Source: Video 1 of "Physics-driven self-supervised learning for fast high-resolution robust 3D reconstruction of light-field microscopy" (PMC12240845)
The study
The authors develop SeReNet, a neural network that turns scanning light-field microscope images into 3D volumes, and test it on several living organisms against other methods, including the slower iterative tomography.

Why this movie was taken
It is a test on living embryonic cells and their small membrane structures. Wild-type (Tuebingen) zebrafish embryos were injected with PH-EGFP mRNA at about the 16-cell stage and imaged live in agarose at 70% epiboly (8 h after fertilization), with a 63x/1.4 oil objective at about 27 °C. PH-EGFP labels membrane; the dark red to yellow-white colours appear to show its intensity. The movie opens on a field labelled "Before reconstruction". The final view has two boxed 3D panels of what appears to be the same region: SeReNet left, iterative tomography right. It carries a "Replay" label, a x200 playing speed, a clock (last reading 00:00:29:44, probably 29 min 44 s) and a 10 µm scale bar. Frame interval not stated.

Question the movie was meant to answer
What do the labelled cells and their membranes do over time, and how does their appearance compare between the two reconstructions?

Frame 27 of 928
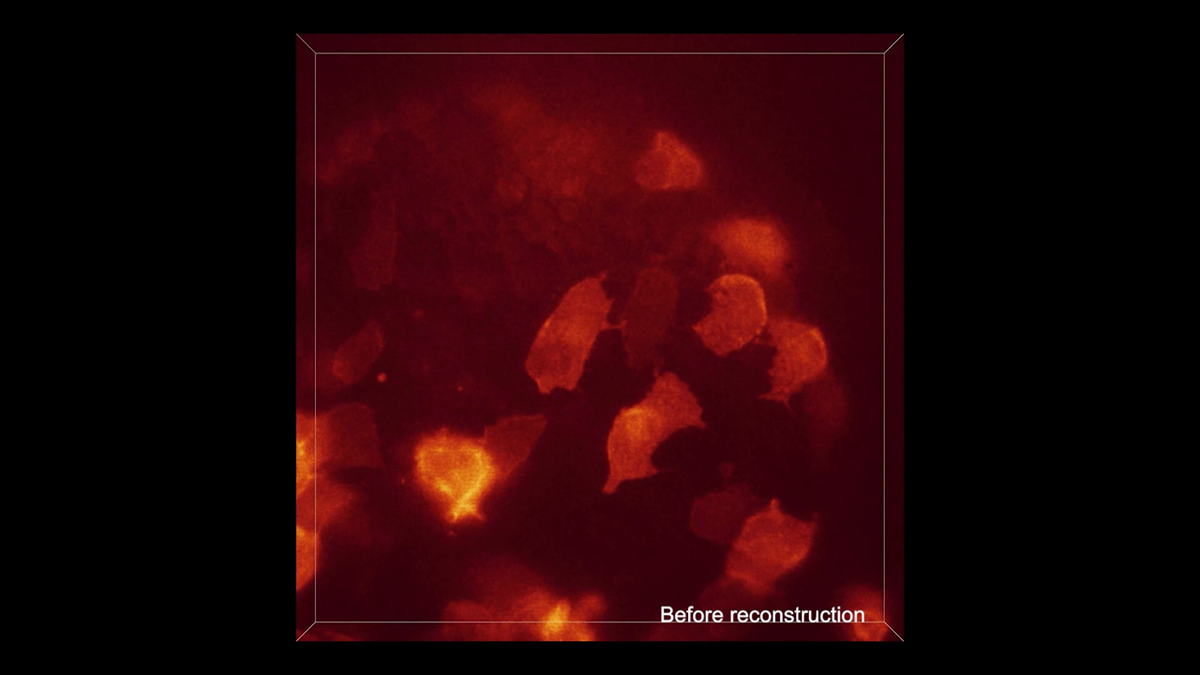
This is a zebrafish gastrula at 70% epiboly, when the blastoderm spreads over the yolk while mesoderm and endoderm precursors move inward and migrate beneath the outer layers. In other work, these cells move with a mix of lamellipodia, filopodia and pressure-driven blebs (PMC2994655). PH domains bind phosphoinositide lipids on the inner face of the plasma membrane, so PH-EGFP should outline such protrusions. The title card gives the subject as migrasome formation, so the structures to watch for are the thin retraction fibres that migrating cells leave behind and the membrane vesicles that form on them.

The embryo is mosaic: labelled cells stand singly or in small groups, as expected if only some descendants inherited mRNA injected at about the 16-cell stage. The dark gaps therefore probably hold unlabelled cells as well as fluid. Unequal mRNA inheritance may explain why one cell far outshines its neighbours, though depth also matters, since the hazy cells lie out of focus before reconstruction.

Several cells are irregular or elongated, with pointed corners and short spikes. Two neighbours each have one smooth, rounded side and one ragged, spiky side, suggesting polarity, but a still image cannot tell advancing protrusions from retracting tails. Small bright spots between cells may be membrane fragments or vesicles.

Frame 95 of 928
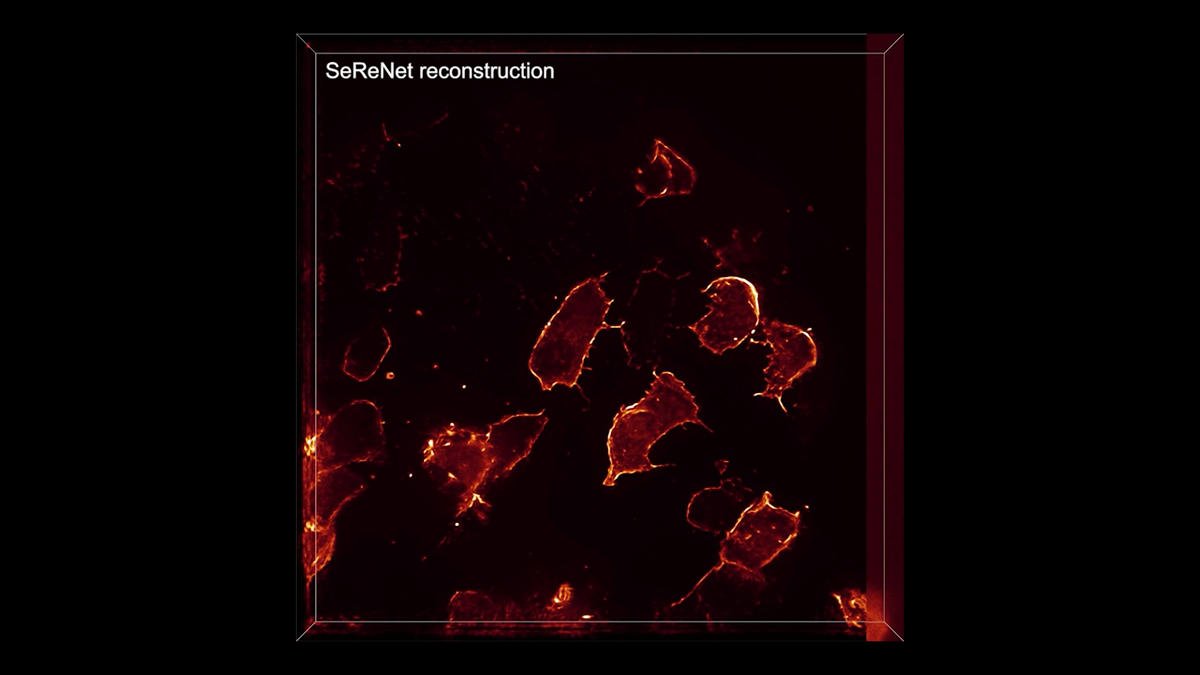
The cells do not visibly move or change shape here. The same instant is shown before and after reconstruction, so the gain is in anatomy. With out-of-focus light removed, PH-EGFP traces thin cell edges, as expected for a probe held at the plasma membrane by phosphoinositides, with weaker signal across the cell bodies.

The cells carry many fine, filopodia-like spikes. One short process links the elongated cell to its dim neighbour, and another cell trails a thread nearly a cell length long. These could be exploratory filopodia or retraction fibres left as a cell moves away; only their growth or shortening will tell. The two polarised cells keep a smooth, bright arc opposite a spiky side, making that asymmetry more convincing. The arc could reflect probe enrichment or simply membrane seen edge-on.

The cell that seemed far brighter than its neighbours now looks comparable but studded with bright spots, so overlapping or out-of-focus membrane probably explains more of its brightness than unequal mRNA inheritance.

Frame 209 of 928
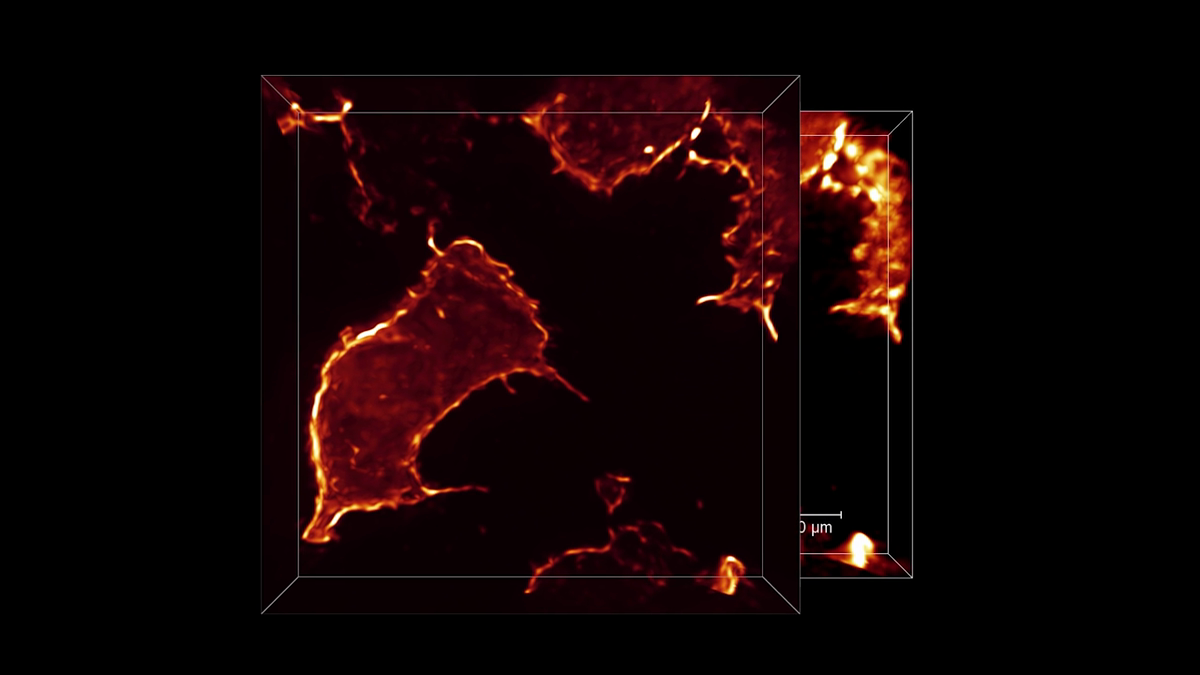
The cells are still held at essentially one instant: the large curved cell keeps the same outline and the same spikes as the view closes in on it, so nothing yet shows protrusions growing or retracting.

The closer view suggests how this cell is held. Its concave side curves between two corners, each extended into a long, thin process. In other cells, such arcs form when contractile cortex pulls between anchored points, so these processes may be attached to matrix or unlabelled neighbours. Alternatively, an unlabelled cell may simply press into the hollow. The opposite, convex side has a thicker, brighter PH-EGFP border, perhaps from folded or steeply oriented membrane rather than local phosphoinositide enrichment. Short spikes crowd the blunt upper end, but its direction of travel remains unknown.

Bright beads line the gap between the two polarised neighbours and could be contact sites, vesicles or membrane fragments. In the partly hidden second reconstruction, the ragged cell's spikes merge into thicker, brighter membrane, making individual protrusions harder to trace.

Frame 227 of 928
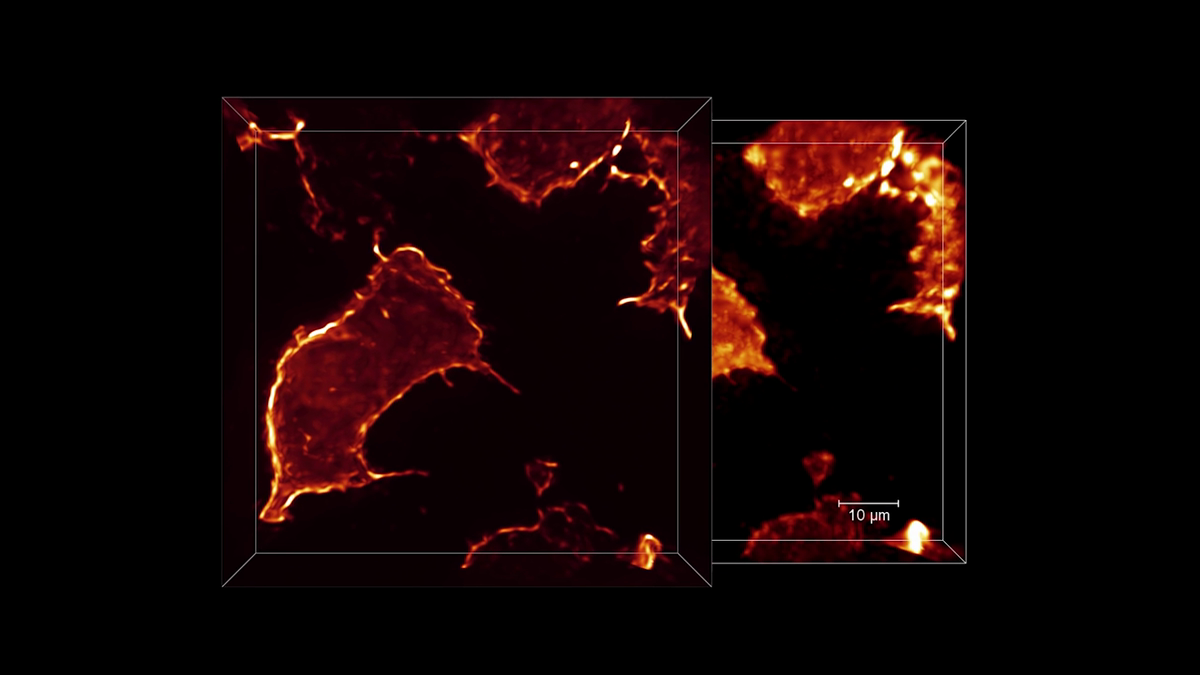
The cells are still held at one instant, with every outline and spike unchanged, so nothing yet shows protrusions growing, retracting or carrying a cell forward. What is new is that more of the same cells can be compared in the iterative-tomography view.

The large curved cell's corner process, several micrometres long by the scale bar, appears in both views, though only faintly in tomography. The ragged cell's two end spikes also match. These are therefore probably real membrane extensions rather than inventions of the network.

The cell bodies differ more. Tomography shows them almost as bright as their borders, whereas SeReNet shows thin rims around dim interiors. Interior signal thus cannot be read as cytosolic PH-EGFP or local phosphoinositide level; membrane above and below the plane probably contributes. The bright body at the lower edge is a small loop in SeReNet but a solid blob in tomography, so it could be a vesicle, a bleb or a folded protrusion.

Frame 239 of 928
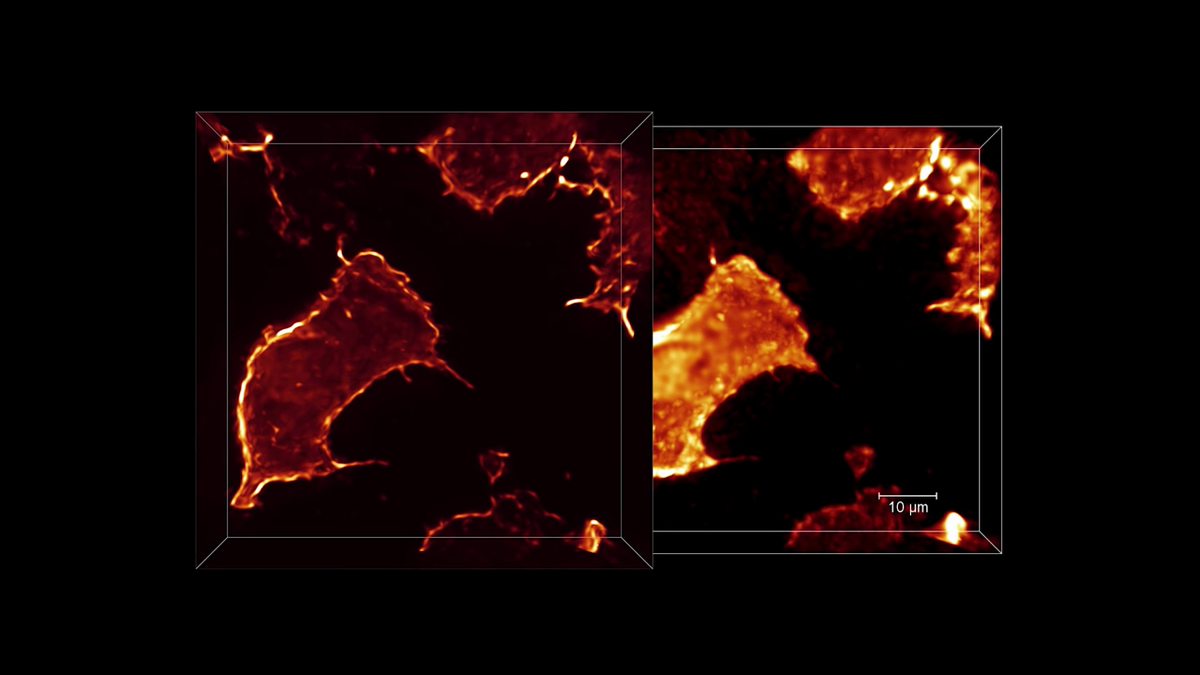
The cells still show no movement: every outline and spike is held at the same instant while more of the tomography view is uncovered. The large curved cell's hollow side can now be checked. Both reconstructions show the same smooth arc running between two corners, each drawn out into a thin process, so this shape is probably real. That fits cortical tension between two anchored corners, but an unlabelled cell filling the hollow would look the same, as it would carry no PH-EGFP.

The spike at the cell's blunt end also appears in both, though in tomography it is a short stub and the neighbouring fine spikes blend into a scalloped edge. Beyond that end, tomography shows a faint, textured patch where SeReNet has only sparse specks, possibly a weakly labelled neighbour or membrane just out of plane. Whether the spike touches it is unclear.

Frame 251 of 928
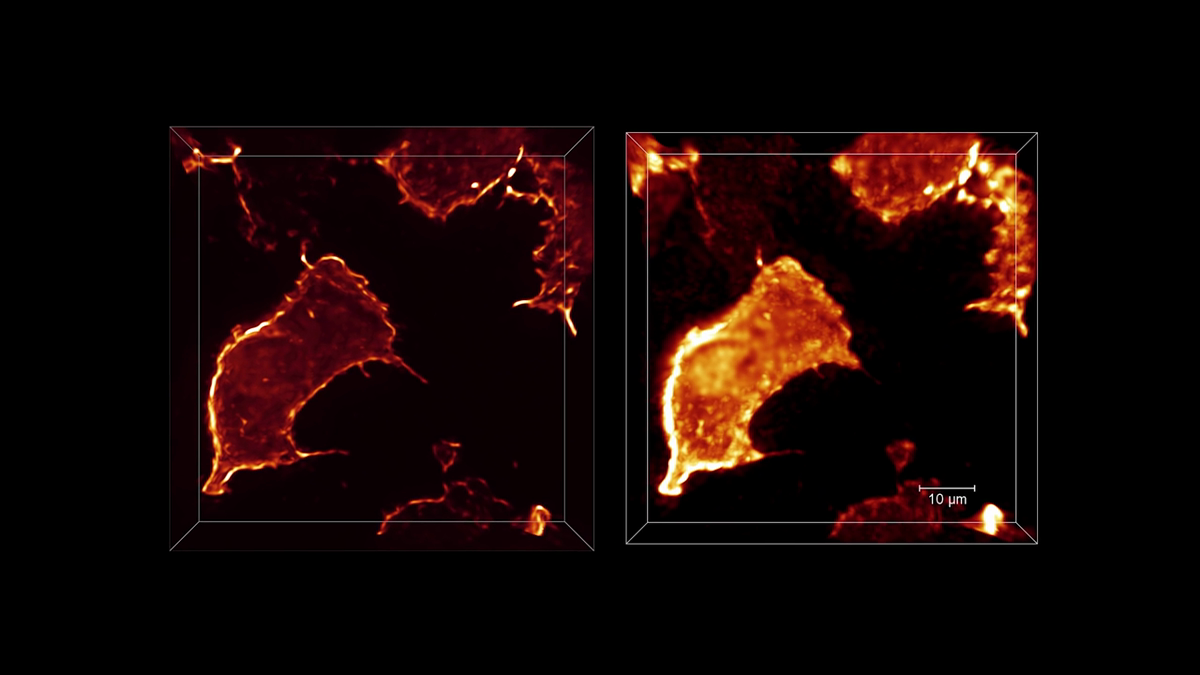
The large curved cell still shows no movement, with its outline and spikes held at one instant, but its whole body can now be compared in both reconstructions. The bright convex border and the blunt foot where it ends appear in both, so this asymmetry is probably real. Stacked or steep membrane could still explain it without extra phosphoinositide, and the foot could be an attachment or a retracting tail.

Tomography also shows a smooth, rounded area about 10 µm across behind that border, beside a grainier region dotted with bright spots. Its size would suit a nucleus, which small EGFP fusions can sometimes enter, but SeReNet shows only a faint hint of it, so overlying membrane is as likely.

Beyond the blunt end, the beaded thread in SeReNet lies along the faint textured patch in tomography. It may therefore be the edge of a weakly labelled cell rather than a free filopodium or retraction fibre.

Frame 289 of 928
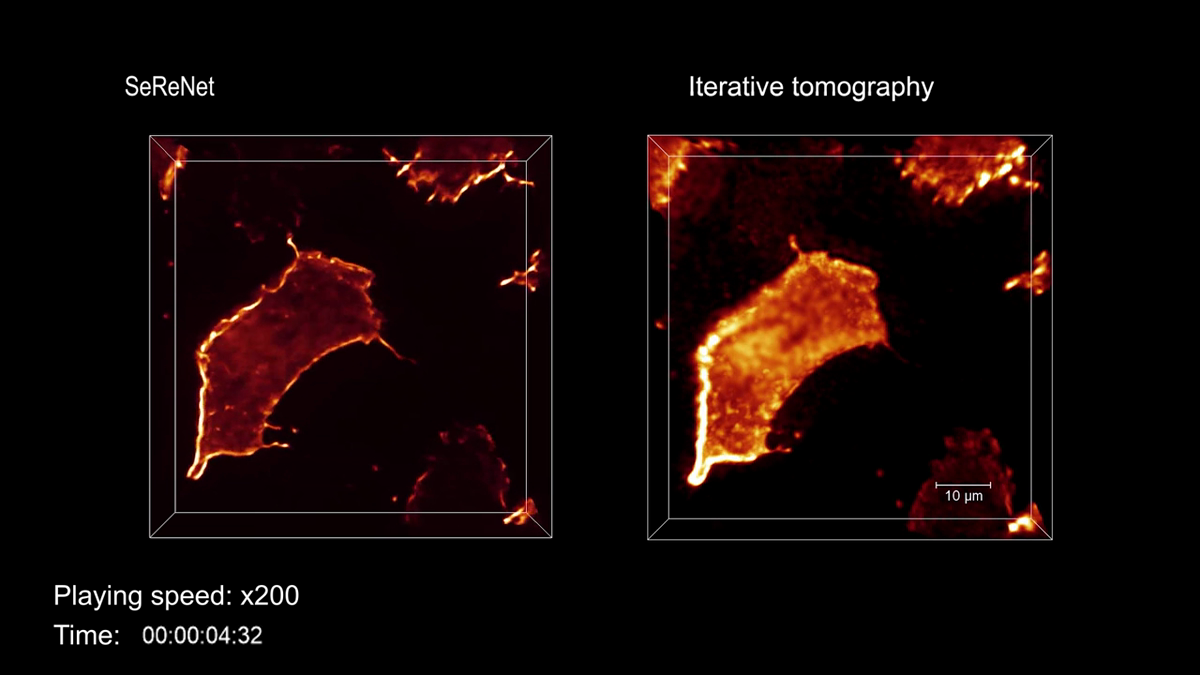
The gastrula cells are now moving: over about four and a half minutes the visible labelled cells shift in the same general direction while each changes shape. The ragged cell withdraws several micrometres out of view, leaving only a forked, spiky tip, so its spikes are on the trailing side and are probably retraction fibres rather than leading filopodia. Its neighbour also recedes, and its lower edge becomes more fringed.

A dim cell moves into view on a similar course. Its ragged front advances several micrometres and joins the small loop beside it, so the loop was probably the tip of its protruding edge, and its smooth trailing side follows. The shared direction suggests a common guidance cue or carriage by the surrounding tissue. The large cell's foot shifts only 1–2 µm meanwhile, so this is not simple drift of the embryo.

The large cell mostly changes shape. Its blunt end broadens and edges forward, its hollow becomes shallower, and its convex border straightens above the foot, as if pulled taut from an attachment there. The lower corner's long process shortens into small branched spikes, whereas the opposite corner's persists, suggesting a longer-lived anchor.

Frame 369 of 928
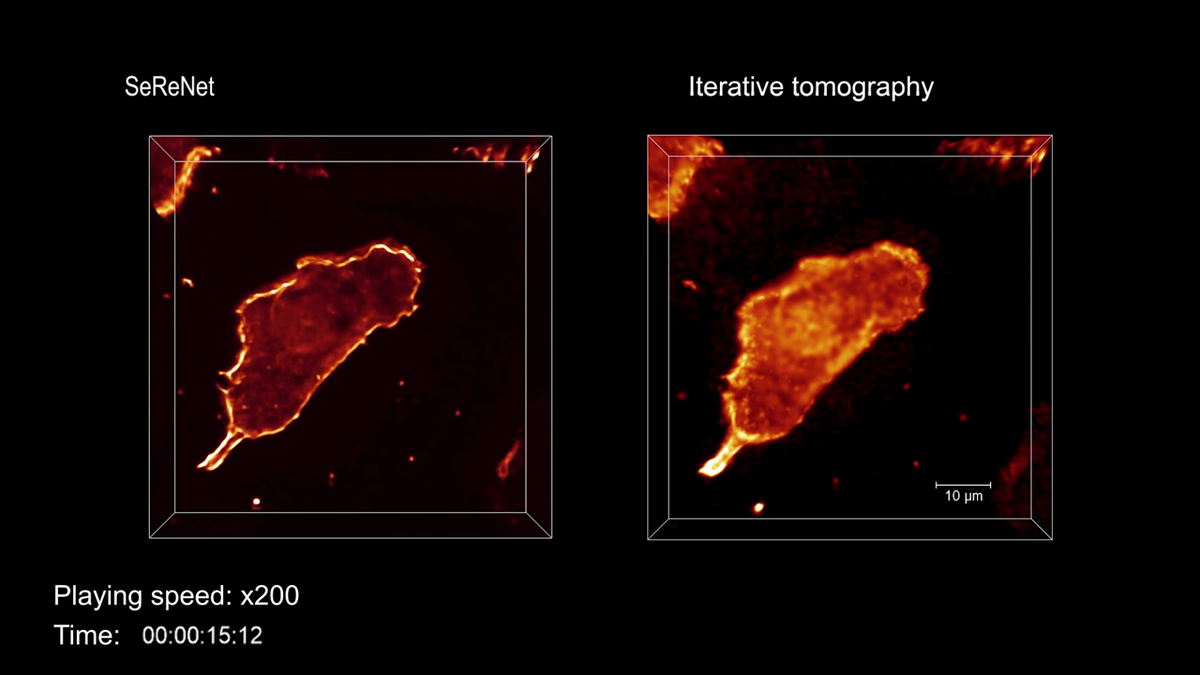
The large cell changes from an arched sheet into a polarised, migratory-looking shape over nearly 11 minutes. Its blunt end spreads into a rounded front that advances roughly 8 µm, while the foot shifts only 2–3 µm and is drawn into a narrow tail as the body pulls forward. Actin-driven protrusion at the front and actomyosin contraction behind an adhesive tail are the probable causes, though neither is labelled.

The hollow straightens as both corner processes disappear, so the opposite corner's process was not the longer-lived anchor I suggested. The front spike lengthens and forks over several minutes, then shrinks away by about 14 minutes, a lifetime that suits an exploratory filopodium. The once-taut convex border becomes thinner and scalloped, consistent with released tension leaving slack membrane.

The rounded interior area moves forward with the body and now has a faint outline in SeReNet too, strengthening the nucleus reading. The dim cell keeps the course it was on and passes mostly out of view, with its thin trailing edge last to go. Another cell's edge enlarges in the opposite corner, also moving the same general way, so the shared direction persists.

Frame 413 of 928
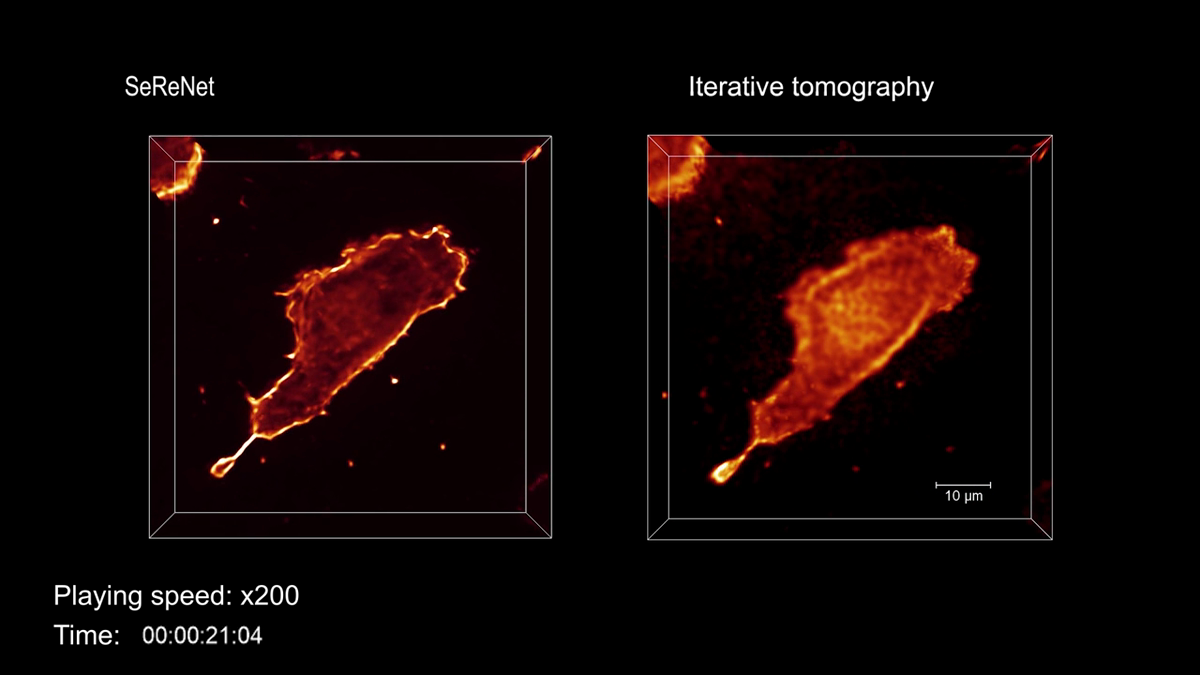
The large cell now advances as a polarised migrating cell, its front moving about 8 µm in nearly 6 minutes, roughly twice its earlier pace. The foot shifts only about 2 µm, so the tail is stretched from a broad, double-edged strand into a thin thread ending in a small bulb. The foot probably remains attached while contraction pulls the rear body forward; it has not yet visibly released.

The flank behind the front withdraws unevenly. It first hollows between short spikes, then collapses inward, leaving a narrow rear neck. The spikes there are therefore probably retraction fibres, whereas the small points that come and go at the front suggest repeated local protrusion.

My nucleus reading now weakens: tomography reveals a curved contour spanning about 20 µm, too large for a typical gastrula nucleus. It more likely marks the edge of the thick cell body, with a flatter lamella ahead, although the nucleus may lie inside. The ragged cell's former neighbour, reduced to a spiky trailing edge, finishes leaving view.

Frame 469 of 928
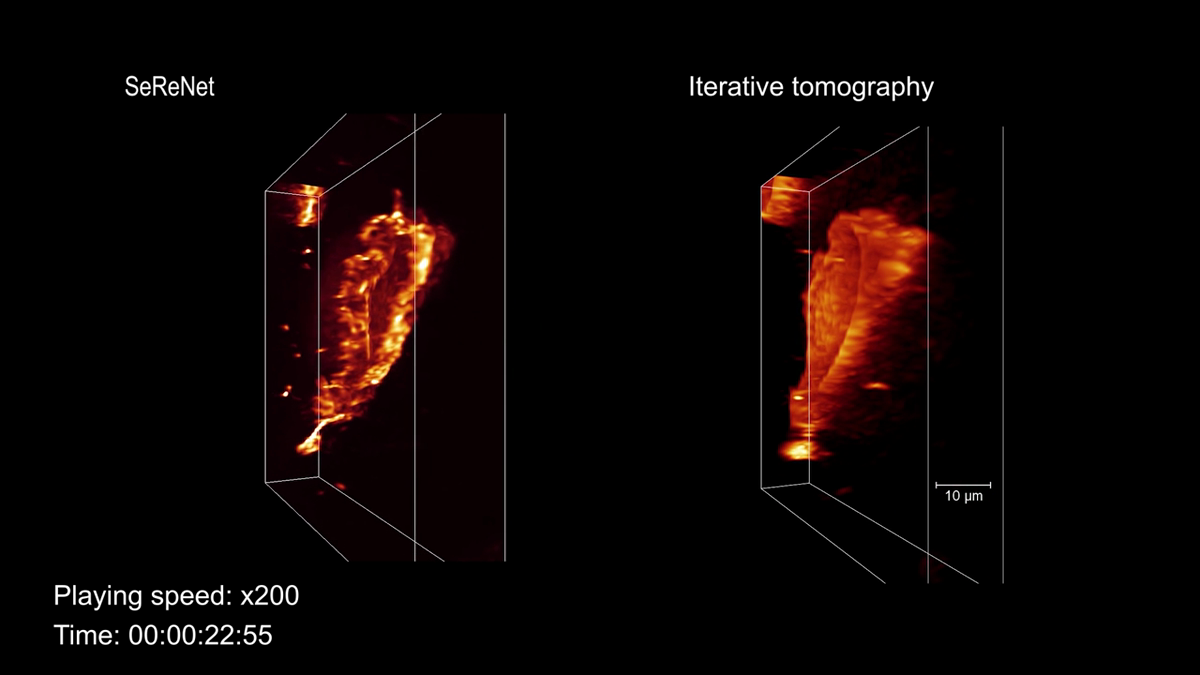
The cell keeps advancing by reshaping its front for nearly 2 minutes, then is held at 22 min 55 s and turned, so the narrowing after that is viewing angle, not contraction. The blunt front becomes a sharp corner, gaining only a few micrometres, while a smooth lobe swells beside it and puts out a thin, filopodium-like spike. Protrusion has probably shifted sideways along the front; a lamella or bleb could make the lobe. The tail thread thins and kinks but still joins its bulb, so the foot holds.

In tomography the contour now extends across the front, separating a smooth-faced body from a thinner-looking apron with fine spots. This supports the thick-body-and-lamella reading, though a fold remains possible. Seen obliquely, SeReNet shows bright, patchy walls around a dim interior, as expected for a membrane shell. Tomography smears the edges and bulb along depth, so true thickness remains uncertain.

